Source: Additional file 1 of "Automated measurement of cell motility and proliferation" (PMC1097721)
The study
The authors built an automated system that images live cells in 384-well plates, outlines and tracks them by software, and measures motility and growth. They test it on two human osteoblast-like lines, KM101 (bone marrow stroma) and MG-63 (osteosarcoma), on different extracellular matrix coatings.

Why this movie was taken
It shows example wells side by side with the software output. Brightfield, 10× objective, no fluorescent marker. Four wells: laminin (upper left), collagen type I (upper right), collagen type IV (lower left), mock-coated plastic (lower right). Coating dose is not stated. Red: software outlines of segmented objects (single cells, clusters or sometimes non-cell particles). Green: tracks joining successive object centres, erased after 10 h. One image every 30 min, 114 h per cell type; the number at bottom left appears to be the scan count. Both lines are covered, probably one after the other, KM101 first; the order is not confirmed. No scale bar.

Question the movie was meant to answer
Do cell movement and growth differ between the four surfaces, and between the two cell lines?

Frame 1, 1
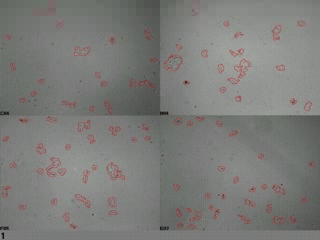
The cells, probably KM101 marrow stromal cells, are sparsely settled on all four surfaces, with most of the substrate still bare, so they have ample room to migrate and divide. Such adherent cells typically crawl by pushing out actin-driven protrusions, anchoring them through integrins, pulling with actomyosin and releasing the rear. Integrin signalling through FAK and ERK also supports cell-cycle entry, so a coating could alter both movement and growth. In other cells, α1β1 and α2β1 bind collagens, while α3β1 and α6β1 bind laminin. On mock-coated plastic, cells probably rely on adsorbed serum proteins, if serum is present, and on matrix they secrete. The experiment asks whether these differences change speed or proliferation.

At this first scan, each well holds mainly isolated cells plus small groups. Many cells on mock-coated plastic have compact outlines, whereas several on collagen I look broader or irregular, perhaps because they have spread further; one image cannot separate this from clustering. The large collagen I cluster could be a clump seeded together or sister cells that stayed in contact. The laminin well looks emptiest, but its upper strip is not rendered in this image; the paper's enlarged clip of the same field shows about 30 outlined objects, particles included, at the first scan. Laminin therefore probably starts at a density similar to the others. No tracks exist yet, so motility is still unknown.

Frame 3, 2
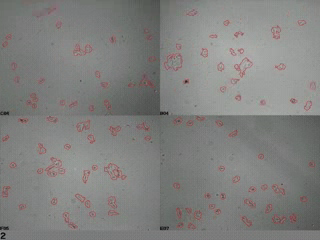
Over this first half hour the cells mostly remodel their edges rather than travel, as expected while adhesions are still forming and turning over. Nearly every recognisable cell stays within about a cell width of its starting place. On collagen I, the central group changes from a branched chain to a broader patch, and the elongated cell just below it shortens. Actin-driven spreading and actomyosin retraction would explain this, though the software could also be redrawing where touching cells meet. On laminin, the large group becomes more lobed as its members begin to separate; the paper's enlarged clip of this field shows its bodies pulling apart. Cells on mock-coated plastic change least, but one interval cannot establish a surface effect.

Several newly outlined objects appear on laminin and collagen I. Most of the laminin ones are not new arrivals or daughters, because the enlarged clip already outlines cells there at the first scan; they were simply not drawn here. Some small dark bodies on laminin remain unoutlined and round, as cells that have settled but not yet spread would be. This is not evidence of growth.

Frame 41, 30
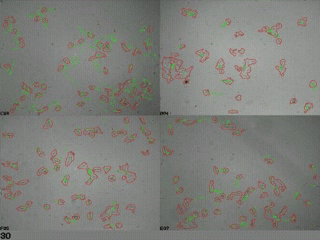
The cells have shifted from edge remodelling to sustained crawling, and over these 14 hours laminin separates from the other three surfaces. On laminin, cells leave the longest, most intermingled paths, with half-hour steps about twice as long as elsewhere, and the central group breaks up, supporting the earlier suggestion that it was separating. Its adhesions probably turn over fast enough for rears to release, perhaps through α3β1 or α6β1. In macrophages, laminin-111 likewise limits spreading and drives faster, less persistent migration than fibronectin (PMC10881148). Cells on collagen I mostly change shape near their starting places, apart from a few such as one that moves a clear distance sideways; firmer α1β1/α2β1 adhesion or stronger cell-cell contact could hold them. Cells on collagen IV and mock plastic take similarly short steps, although the left-centre collagen IV cluster disperses.

The large collagen I cluster widens and becomes lobed, through spreading, division or recruitment. Outlines rise by about half on laminin but hardly on collagen I. Part of the laminin rise comes from round bodies that settle, spread and begin to crawl within one to three hours, as the paper's enlarged clip of this field shows. Division may add more, but dispersal adds outlines, clusters hide cells and their motion, and cells can enter the view.

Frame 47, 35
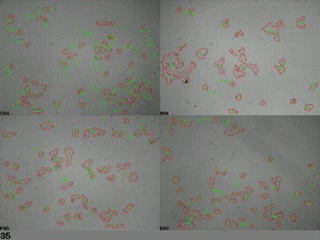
The cells keep the surface-dependent behaviour seen earlier, and their contacts prove reversible. On laminin, cells in the central group link into chains and then come apart again within these 2.5 hours, while those in the crowded lower right regroup. Such exchange fits weak cell-cell adhesion overcome by crawling. On collagen I, the large cluster stays put while its lobed margin reshapes, and the upper right group draws its branches into a more compact patch, probably by actomyosin contraction. This supports local protrusion and retraction without net travel. Collagen IV cells leave their right-hand cluster early, whereas some lower left cells on mock plastic join into a chain.

Laminin outlines do not keep rising and may fall slightly as cells touch, so the earlier increase cannot be read directly as proliferation. One elongated collagen I cell below the central group shifts slightly and rounds up, possibly for mitosis, but detachment or simple retraction would look similar and no daughters are visible yet.

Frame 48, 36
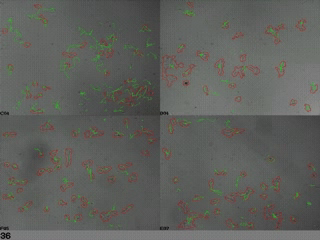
Most cells stay where they were over this half hour, adjusting edges and contacts rather than travelling. On collagen IV, neighbouring cells now share outlines, including the upper-centre pair and the small groups left of centre. They have probably extended lamellae into contact, though dimmer light could also make the software merge close cells. Two adjacent cells on mock plastic join similarly. On collagen I, the arm beside the large cluster becomes a separate object while the main mass stays put, consistent with a local junction or thin process giving way.

The elongated collagen I cell that had rounded below the central group is now a flatter oval with no daughter pair. That gives no support for mitosis and fits transient retraction and re-spreading better.

Several laminin cells lose outlines while their tracks remain, as illumination drops and shading appears. Such simultaneous loss is more likely missed detection than death or detachment, so this lower count does not show reduced growth.

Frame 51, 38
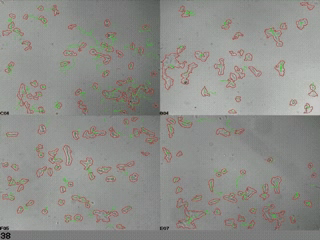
The cells are still reshaping and exchanging contacts more than travelling during this hour. Many laminin cells regain outlines in places where they were lost, beginning in the first half hour and continuing as illumination recovers. That supports missed detection, since death or detachment would not reverse this way, and the rebound is not a burst of proliferation.

On collagen I, the central branched group resolves into several touching or separate objects. Two cells below it, probably including the one that had rounded, become broader and angular, as expected if lamellipodia spread and anchor at new adhesions; this further favours re-spreading over mitosis. The large cluster holds its place, and the arm beside it extends down to a dark particle.

One compact object near the right edge of the collagen I well first curves, then becomes two touching outlines. Division is possible, but no mitotic rounding is seen, so two overlapping cells separating is equally plausible. On mock plastic, the elongated upper group also splits, probably as a contact loosens or becomes resolvable.

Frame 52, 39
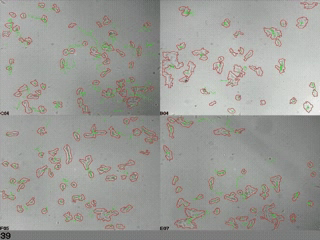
The cells are cycling quickly between protrusion and retraction, with little net travel in this half hour, most clearly on collagen I. In the upper right group there, the long stalk and its rounded end give way to a compact oval cell just below a broader, ruffled mass. The trailing process has probably shortened by actomyosin contraction as its contact or adhesion gave way. The central group's three objects become two broad, jagged, touching ones, as spreading lamellae would produce, although the software may also be merging neighbours. One compact cell above them elongates, while the triangular cell below and to their left shrinks, so neighbours on one coating are out of phase.

The possible daughter pair near the right edge remains as two, slightly farther apart, which favours two real cells but does not establish division. Two small outlines appear low in the well without visible parents, so they do not show growth.

Laminin cells again regroup in the crowded lower right, and two small mock-plastic neighbours join, so contacts remain reversible.

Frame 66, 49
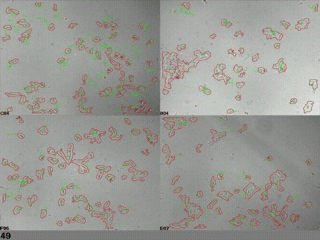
The cells are now joining into larger connected groups, most clearly on the two collagens and mock plastic, probably as spreading lamellae and random encounters create contacts faster than retraction breaks them. On collagen I, the large cluster first takes in its neighbouring arm, then the branched group beyond it, so recruitment explains part of its growth without requiring division. The central collagen I group does the opposite, breaking into smaller compact cells. On collagen IV, the long upright cell and its Y-shaped neighbour become linked by thin arms. On mock plastic, the lower left cells merge into a broad mass, while a central cell flattens into an angular sheet.

Laminin cells keep moving furthest and forming temporary chains, and some divide: in the paper's enlarged clip of this field, one rounded cell becomes two touching round bodies between about clocks 46 and 48.

The suspected daughter pair on collagen I repeatedly merges and separates, ending as one outline, which weakens the case for two distinct cells. The two small parentless outlines vanish within half an hour, and one flickers back in the same place, so particles or false detections are likely. Outline counts still underestimate clustered cells.

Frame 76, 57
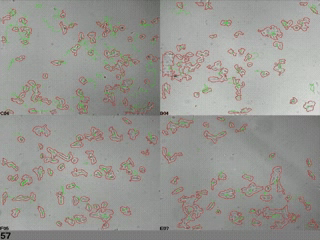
The cells keep making and breaking contacts, so the joining seen at clock 49 was not lasting consolidation. On collagen I, the large cluster stays in place, but its arm and margin resolve into many separate outlines around a broad core. Its earlier recruitment was therefore probably loose contact, and the extra outlines do not demonstrate division. On collagen IV, the linked upright and Y-shaped cells shift their connections, then separate, as retraction would produce.

Individual cells change shape within hours. Below the central collagen I group, two cells become joined by a long process, which withdraws and later re-forms. The upper right group divides into lobes, then gathers into a rosette-like mass. On mock plastic, the central sheet briefly bridges to the tall group beside it, which then narrows and grows a tail, while the lower right cells remain a broad network.

Laminin cells still travel furthest, and they are proliferating. In the paper's enlarged clip of this field, a spread cell rounds up at clock 51, becomes two round daughters at clock 52, and both are re-spreading by clock 53, the usual course of mitotic rounding; here the same event shows only as a compact outline that widens. A right-edge collagen I cell loses its outline while its track remains; missed detection or departure are both possible.

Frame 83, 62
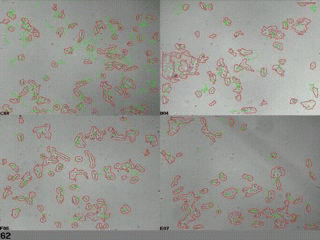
The cells are still trading contacts faster than they travel. On collagen I, a long cell below the central group reaches toward its lower-left neighbour, bridges to it by clock 60, then the link breaks and compact separate cells remain. Protrusion followed by actomyosin retraction, overcoming a weak junction, would explain this. The large cluster's scattered margin is outlined again as one ring-like mass around an internal gap, without moving away, so its apparent fragmentation was also reversible. The chain at the upper right gathers into a broad patch.

On mock plastic, the tall group holds its shape until clock 61, then shortens to a rounded body with its tail detached within one scan, probably as an adhesion or contact releases. Several collagen IV neighbours join into elongated chains.

The lost right-edge collagen I cell is outlined beside its old track from clock 60, favouring missed detection over departure, though re-entry is possible. Laminin cells still show the most extensive paths. No mitosis is resolved.

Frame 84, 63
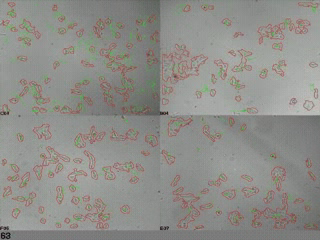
The cells appear to reverse contacts within a single scan, most clearly on collagen I, but illumination dips by about a tenth there during this scan alone, so some joins and splits may be changes in detection. In the central group, the upper cell and the two cells below become one chain through a narrow neck, probably as processes extend into contact, although merged outlines cannot show a mature junction. The large cluster takes in its broadened right-hand neighbour. Meanwhile, the broad patch at the upper right resolves into several compact, touching outlines, so its gathering at clock 62 was brief or its internal boundaries are now drawn differently. These are more likely existing cells loosening or being outlined separately than a burst of division.

One collagen I cell at the lower edge is outlined shorter, mainly at its trailing end, while its front advances slightly. Release of rear adhesions during crawling could do this, but so could loss of a faint rear part from the outline. The broad cell at the lower right draws in its pointed side. Two small outlines low in the well vanish together, again favouring particles or false detections.

On mock plastic, where the light changes less, the side arm of the upper chain rounds up, probably by retraction; mitosis is unproven.

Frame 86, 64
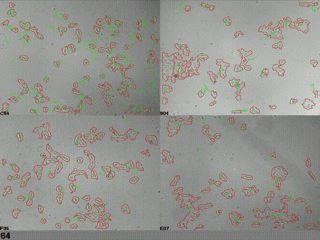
The cells again swap contacts within half an hour while their bodies stay nearly in place, though recovering illumination restores some outlines as well. On collagen I, the central chain survives and its narrow neck thickens, while its lower left cell rounds, so this link outlasts both the single scan and the dim light. Just below, two broad cells and the small one beneath them become a vertical chain, probably as lamellae reach across the gaps. The compact outlines at the upper right merge back into a broad patch, which argues against their separation having been division. The large cluster's right-hand arm narrows, as retraction would produce.

On mock plastic, the upper chain breaks into a rounded upper part and a short lower chain, while the lower right network takes in its left-hand neighbour and its upright arm shortens. Several collagen IV neighbours join, yet a thinly linked lower left pair separates.

An outline now sits behind the lower-edge collagen I cell, over dark specks already present, and small outlines low in the well return as the light recovers. The rear shortening at clock 63 was therefore probably debris dropping out of detection, and the missing small objects had not left.

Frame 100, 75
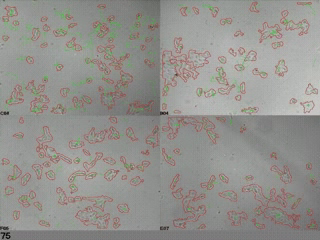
The cells are building broader contact groups on laminin, collagen IV and mock plastic over these 5.5 hours, and some last for hours. On mock plastic, the upper left mass joins the neighbouring chain and stays joined, and the lower right network widens, finally linking to an elongated cell above it. More cells and more spreading would both raise such encounters, so this hints at rising density without measuring division. Laminin cells still have the most extensive tracks, yet their lower groups now form broad patches as well as chains, so contact may increasingly restrain them.

On collagen I, the central chain instead breaks into compact cells, while the large cluster stays anchored and its right lobe broadens. A small cell near the right edge gives way to a broad angular one, by spreading or by entry from outside. One central cell stretches into two lobes on a thin neck; cytokinesis is possible, but no rounding preceded it and a dark particle accompanies one lobe.

The lower-edge collagen I cell has not advanced further, so it shows no sustained crawling.

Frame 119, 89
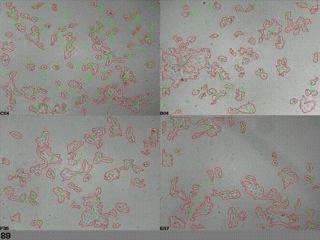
The cells are still turning contacts over, but some groups now compact and last for hours. On collagen IV, the long horizontal arm above the lower cluster shortens and its body gathers onto the cluster, as actomyosin contraction after contact would produce. The upright cell there joins its lower neighbours into a chain. On collagen I, the anchored large cluster's lobes are outlined as a more continuous mass, and several central cells gather into a rosette. The row below them links up, breaks into compact cells by clock 81, then partly rejoins.

The two-lobed collagen I cell keeps its lobes joined for 7 hours, which argues against the cytokinesis I considered at clock 75. The angular right-edge cell elongates, then gives way to several smaller outlines; division, separating neighbours or arrivals could explain this.

On mock plastic, the joined upper left mass separates, so that contact was not permanent. Laminin cells briefly form a large central network, then disperse with extensive tracks, weakening my suggestion that contact increasingly restrains them.

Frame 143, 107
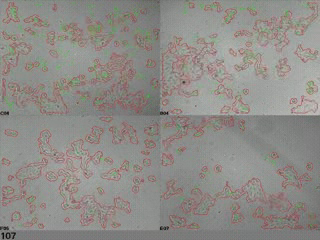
The cells are gathering into larger connected groups, and several of these last for hours, probably as rising cell density and spreading make contacts form faster than they break. On collagen I, the two upper right rosettes link into one network by about clock 98 and stay largely joined, while the anchored large cluster keeps a shifting, lobed margin. Collagen IV cells build a column down toward the lower cluster, also lasting from about clock 98, and cells at the left merge into a broad sheet.

The two-lobed collagen I cell draws into one compact body by clock 98, which argues further against cytokinesis, then spreads and meets an arm reaching down from the central group. A right-edge cell moves fully into view and becomes broad and angular, so immigration adds to outlines here.

Laminin cells again form wide lower patches but keep extensive tracks above them. Contact may restrain them locally, although a merged outline also hides movement inside a group. No division is resolved.

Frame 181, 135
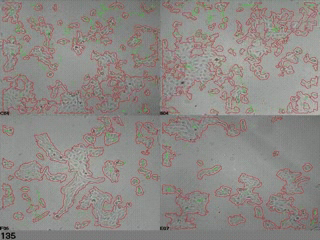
The cells are consolidating into multicellular sheets, which fits continued proliferation combined with spreading and contacts that increasingly outlast retraction. On collagen I, the anchored large cluster first loosens at its margin, then fills in from about clock 117, with many bodies packed inside one continuous outline. On mock plastic, the upper left branched chain becomes a broad sheet by about clock 121 and stays one. Both sheets touch the edge of view, so immigration could contribute; no mitosis is resolved.

On collagen IV, the column loses its link to the lower cluster by clock 111, then merges with the central group, while the lower cluster joins its right-hand neighbour into a crescent. The upright "cell" there now contains several bodies, so some of what I called single cells were probably small colonies.

Laminin cells form dense lower patches, while tracks concentrate among the scattered upper cells. This fits contact-limited movement, although a merged outline averages away motion inside it.

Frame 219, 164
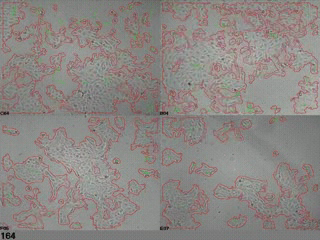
The cells have passed from scattered colonies to broad sheets over these 14.5 hours, probably because proliferation and spreading bring colony edges together faster than contraction separates them. On collagen IV, the central group joins the lower cluster by clock 150, its long lower leg narrows, comes away and breaks into small pieces, and the whole becomes a densely populated sheet by clock 159. Merging explains part of this, but so many bodies this far from the edge also favour division over immigration. On collagen I, the large cluster expands rightward and upward, largely filling gaps toward the upper right network. On laminin, the lower patch grows upward through the centre, and long tracks shrink to the remaining open spaces.

On mock plastic, the central group sends out a tail that links to its right-hand neighbours by clock 150, but the upper left sheet splits in two by about clock 147, so even dense sheets can still part.

Mock plastic keeps the most bare area, suggesting slower growth, less spreading or less effective dispersal in this single well.

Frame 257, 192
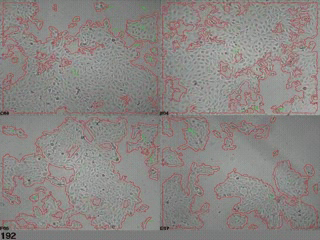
The cells are approaching confluence on laminin and collagen I, as continuing proliferation supplies cells that spread into the remaining gaps. On laminin, the lower patches fuse and the enclosed left-hand gap closes between clocks 183 and 188, leaving closely packed, evenly spaced cells. Filling an interior hole while packing stays dense favours division over spreading alone. On collagen I, the left and upper right sheets form one continuous layer by clock 188, and the bare area at the lower right shrinks from its margins. This corrects any impression from the early outline counts that collagen I supported little growth; clusters were hiding cells.

Collagen IV's central sheet fills its lower indentations and fuses more broadly with the group above. Mock-plastic colonies become denser and smoother-edged, and the tall right one draws apart from its lower neighbour, probably through cohesion and contraction outweighing outward crawling. Much plastic stays bare, again suggesting slower growth or spreading.

Tracks are now few and short, but whole-sheet centres cannot reveal movement inside. No individual mitosis is resolved.

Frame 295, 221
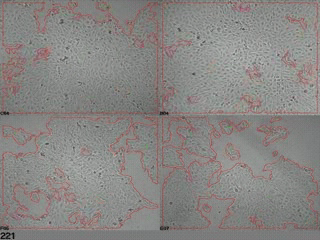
The cells keep proliferating after they meet, so layers become more crowded as well as wider. On collagen I, the lower right gap shrinks steadily and closes by about clock 216, leaving an essentially confluent layer. Its cell bodies are packed about a quarter more closely than at clock 192, which favours continued division over spreading alone and suggests contact inhibition is not yet complete. The lower laminin layer, already dense at clock 192, changes little in packing; cells there mainly fill most left- and right-hand gaps, leaving mainly an upper strip. More dark rounded bodies dot both layers; mitotic, dying or loosely attached cells are all possible.

Collagen IV's central sheet joins the left colony by clock 202, then partly encloses a lower left gap. On mock plastic, the tall right colony rejoins its neighbours by clock 202, so the separation at clock 192 was temporary; their sheet then advances and links leftward. Mock plastic still lags in coverage, but this expansion suggests delayed filling more than an inability to grow.

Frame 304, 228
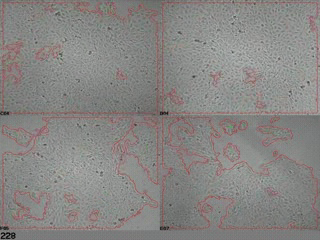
The sheets are now filling indentations and meeting neighbours faster than their straighter fronts advance, as expected where edges converge from several sides and continued division probably supplies cells. On laminin, the margin fills its upper notches and reaches the small colony beyond it by about clock 228, leaving only a thin bare strip. On mock plastic, the left colonies join the main sheet by clock 227 and its right-edge notch fills, while the long upper front scarcely moves. The isolated colonies above stay nearly in place, so cohesion probably still limits dispersal there.

On collagen IV, the central sheet meets the right colony more broadly and narrows the gap between them, but the lower left gap persists.

The collagen I layer stays confluent; its shifting internal outlines still contain cells, so they are probably segmentation errors rather than wounds. Several dark rounded bodies there persist undivided for 3.5 hours, and one is probably the dark particle that lay beside the large cluster from the start. That favours dead or loosely attached cells, or debris carried by the layer, over normal mitosis, which took about an hour and a half from rounding to re-spreading in a laminin cell earlier in this run.

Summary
The cells, probably KM101 marrow stromal cells, behave as a population that crawls, makes contacts and multiplies until the surface fills. Their cohesion supports that identity: in the paper's MG-63 clip, the cells are thin spindles that stay largely apart. They presumably attach through integrins and move by actin protrusion and actomyosin retraction, none of which is labelled here. At clock 1 they were sparse. By clock 30 (about 14.5 h) paths were longest on laminin, whereas collagen I cells mostly reshaped in place. Through about clock 89 (44 h) contacts formed and broke within hours, often within one scan, so many apparent splits were not divisions. From clocks 98–135 (48–67 h) many groups lasted longer, and by clock 164 (81.5 h) they had become broad sheets. Proliferation contributed: the paper's enlarged clip of this laminin field shows cells rounding, splitting and re-spreading as pairs, for example at clocks 51–53, although this movie does not resolve mitosis. Spreading, merging and immigration also helped. Collagen I was essentially confluent by about clock 216 (107.5 h) and laminin nearly so by clock 228 (113.5 h). Collagen IV and mock plastic kept open gaps.

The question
Partly answered. Movement appears to differ by surface: up to about clock 89, half-hour steps of separate cells were longest on laminin, about twice those elsewhere over clocks 2–30. Collagen I, collagen IV and mock plastic were not clearly ranked among themselves. Later tracks follow whole sheets, so they cannot compare cell speeds. Final coverage also differs: at clock 228 collagen I is full, laminin nearly so, collagen IV keeps roughly a tenth of its field bare and mock plastic roughly a fifth. This suggests different growth, but starting clusters differed, each surface is one well, and outline counts miss clustered cells. The two lines cannot be compared, because these 228 scans show one continuous culture, about one 114 h run, with no reseeding.

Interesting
1. Early travel and final coverage seem uncoupled: collagen I cells travelled little yet filled their well first. Adhesion could favour division or cohesion over dispersal. In most of eight pancreatic cancer lines, collagen I promoted adhesion, proliferation and migration together (PMC2361410), so uncoupling would be unusual. Confidence is low to moderate, since the large starting cluster may explain it. Test with matched single-cell seeding, nuclear tracking, EdU and α1/α2 integrin blocking.

2. Contacts shifted gradually from mostly reversible to mostly lasting around clocks 75–164, although even dense mock-plastic sheets still parted at about clocks 147 and 175. Junctions may mature, or crowding may simply leave nowhere to retract. I am moderately confident of the trend, not its cause. Test by imaging cadherins and β-catenin at several seeding densities, with cadherin blocking or ROCK inhibition.

3. Collagen I kept crowding after its cells met (packing rose by about a quarter over clocks 192–221), while the lower laminin layer barely changed. Dark rounded bodies accumulated in both. Contact inhibition may be incomplete on collagen I, with some cells dying or being extruded. I am moderately confident of the crowding but unsure what the bodies are; several persisted 3.5 h without dividing, and one is probably a particle present from the start. Test with nuclear counts, Ki-67 or EdU, phospho-histone H3, cleaved caspase-3 and a viability dye.

